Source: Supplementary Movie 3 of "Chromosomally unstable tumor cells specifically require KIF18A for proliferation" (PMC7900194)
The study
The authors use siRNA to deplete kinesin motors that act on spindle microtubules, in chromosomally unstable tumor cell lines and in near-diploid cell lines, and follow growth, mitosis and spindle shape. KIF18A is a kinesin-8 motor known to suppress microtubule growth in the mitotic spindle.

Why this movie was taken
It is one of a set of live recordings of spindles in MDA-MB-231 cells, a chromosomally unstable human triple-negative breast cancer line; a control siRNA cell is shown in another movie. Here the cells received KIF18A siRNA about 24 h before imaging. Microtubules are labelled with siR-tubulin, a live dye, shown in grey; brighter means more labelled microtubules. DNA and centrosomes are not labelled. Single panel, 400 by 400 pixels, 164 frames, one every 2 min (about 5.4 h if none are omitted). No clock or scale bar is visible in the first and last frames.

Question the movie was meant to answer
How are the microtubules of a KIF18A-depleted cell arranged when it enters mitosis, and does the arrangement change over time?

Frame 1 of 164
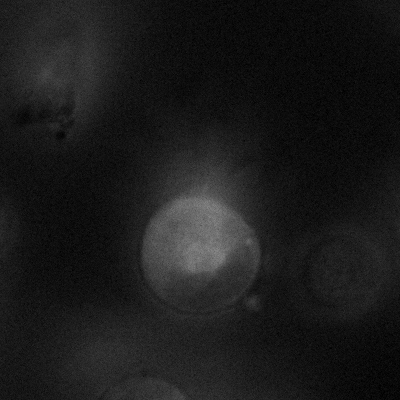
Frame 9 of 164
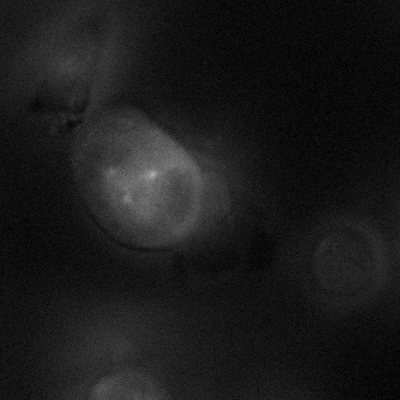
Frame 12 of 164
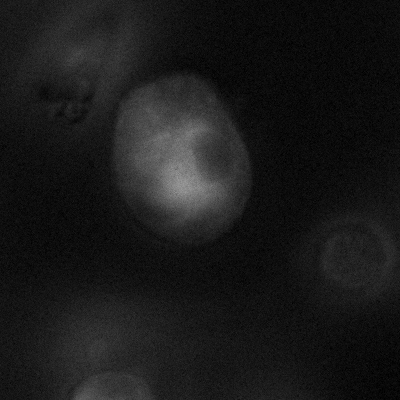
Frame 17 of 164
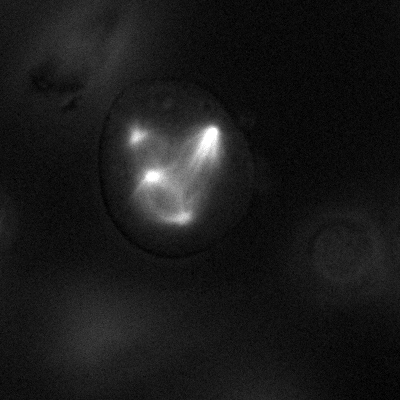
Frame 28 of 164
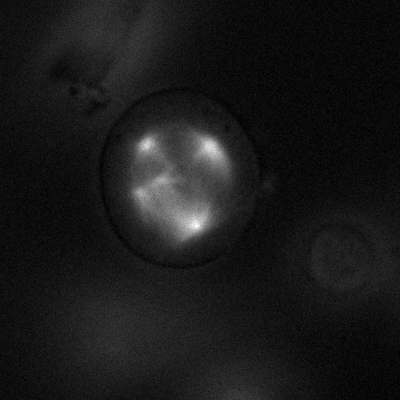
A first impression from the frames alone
Four microtubule foci exist before any spindle forms, and all four become poles. Seen: three foci at frame 9, at least four by about frame 10, and four again at frame 14 while the tubulin-excluding oval is still intact. All four carry fibres by frame 28, and no bipolar stage appears. Known: forces in the spindle can fragment poles, and KIF18A loss is associated with pole defects in some unstable lines. Inference: force from a mature spindle cannot have created these poles. Inherited extra centrosomes, or pericentriolar material fragmented before envelope breakdown, must explain this cell. If KIF18A loss is involved, it acted in the previous division or before spindle assembly.

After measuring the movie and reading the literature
Cell enters mitosis with four poles already made
One unusually large tumor cell already had four microtubule-organizing points before its spindle formed, and all four became spindle poles; the paper already names this event and reports that removing KIF18A did not increase it.

The observation is right, for one cell. In frames 13 to 15 the cell contains four compact tubulin foci, each at least about twice as strong as any other feature, while the tubulin-excluding oval is still present and no spindle exists. Between frames 15 and 16 tubulin leaves the cytoplasm and gathers on these foci, as expected at envelope breakdown, although no nuclear marker confirms it. All four can be followed into the spindle, and no bipolar stage appears. The earlier frames are weaker: three foci in frame 9 and four in frame 10 are visible, but frames 11 and 12 are out of focus, so foci cannot be followed across that gap. The left pole later shows a second maximum, so its identity is a little less certain.

Only two of five other movies show the stage before the spindle. The control cell in Movie 1 and the KIF18A plus MAD2 cell in Movie 4 each have two main foci. These movies were chosen by class and give no frequency.

The reader's main inference holds: a mature spindle cannot have made these four poles. Prophase forces remain possible. The KIF18A link is not supported. The paper defines this class, uses this movie as its example, and plots it: about 10% of 126 control cells and 15% of 172 KIF18A siRNA cells, with no significant difference indicated. The text says that pole fragmentation rose but multipolar entry did not. The KIF18A bar is slightly higher in each related panel, so a small effect is not excluded, but the reader's own refuting condition is largely met.

The movie adds one clue about cause. The cell is about 165 pixels across, against 101 to 114 in four other movies. Extra centrosomes in an enlarged, perhaps near-tetraploid cell are the simplest account, and four centrosomes with multipolar spindles are known after genome doubling. The support is limited. Pixel scale is assumed, and the two clear daughters add up to only about 0.4 of the mother's spherical volume, so size does not measure ploidy. Centrioles, DNA and the previous division were not imaged. Ploidy, inheritance and prophase fragmentation are therefore untested.

One small correction to the paper: it cites Movies 1 to 3 as showing bipolar spindles before fragmentation, yet Movie 3 starts multipolar, as its own title says. The finding is real but ordinary, and already reported with its control.

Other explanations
1. PCM fragmentation or centriole disengagement before envelope breakdown, with KIF18A loss responsible: about 17%. For: about 60% of fixed multipolar KIF18A-depleted cells have poles without centrioles, and fragmentation does not need a bipolar spindle. Against: the four foci are similar in strength; in Movie 5 fragmentation follows a single intact focus in mitosis (1 cell); live multipolar entry is not significantly increased. Test needed: centrin and pericentrin live; cannot be run here.
2. Extra centrosomes caused by KIF18A siRNA through a previous failed division: about 12%. For: about 24 h of knockdown before imaging, large cell. Against: similar share of four-centriole spindles in both conditions, no significant rise in multipolar entry. Test needed: lineage imaging; cannot be run.
3. Some foci are acentrosomal or Golgi microtubule clusters, or debris: about 5%. Against: all four strengthen together at spindle assembly and become poles.
4. Artefact of focus, noise or display: about 1% for frames 13-15. Focus does remove the evidence in frames 11-12.
5. Force from a mature spindle splitting two poles: excluded for the four foci of frames 13-15, which precede the spindle. Prophase astral, cortical or nuclear-envelope forces are not excluded.

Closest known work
Nearest: PMC7900194 (source; opened). Same movie and event class, counted with controls. Left as new: only the details that this one cell is large and that its four foci precede the spindle.
PMC10413984 (opened, passages): review; tetraploid cells with two centrosomes in G1 have four in the next mitosis and often form multipolar spindles, and partial cytokinesis can leave fewer daughters than poles. Same pattern; no KIF18A depletion in the passages read.
PMC3208627 (opened, passages): induced tetraploid cells; 36% of tetraploid HCT116 and 93% of tetraploid HeLa had multipolar spindles. Ploidy was induced on purpose.
PMC11287020 (opened, passages): centrosome clustering after genome doubling depends on kinesins; cites the source paper for KIF18A. Different perturbation.
PMC12121739 (abstract only): separates extra centrosomes from PCM fragmentation, for Myo10 and HSET.

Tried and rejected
First threshold segmentation merged neighbours and gave unusable areas. A ray-based outline followed the spindle in the large cell and was rejected; an ellipse fitted to the dark rim was used (a check figure). Checks printed no text; the spot measurement was rewritten and succeeded in a check. Saturation begins only at frame 16, so it cannot create the four earlier foci. The volume ratio was dropped as evidence for ploidy, because the daughters do not add up to the mother. Daughter count was not settled: two linked daughters are clear, a third out-of-focus piece at frames 96-98 is possible.

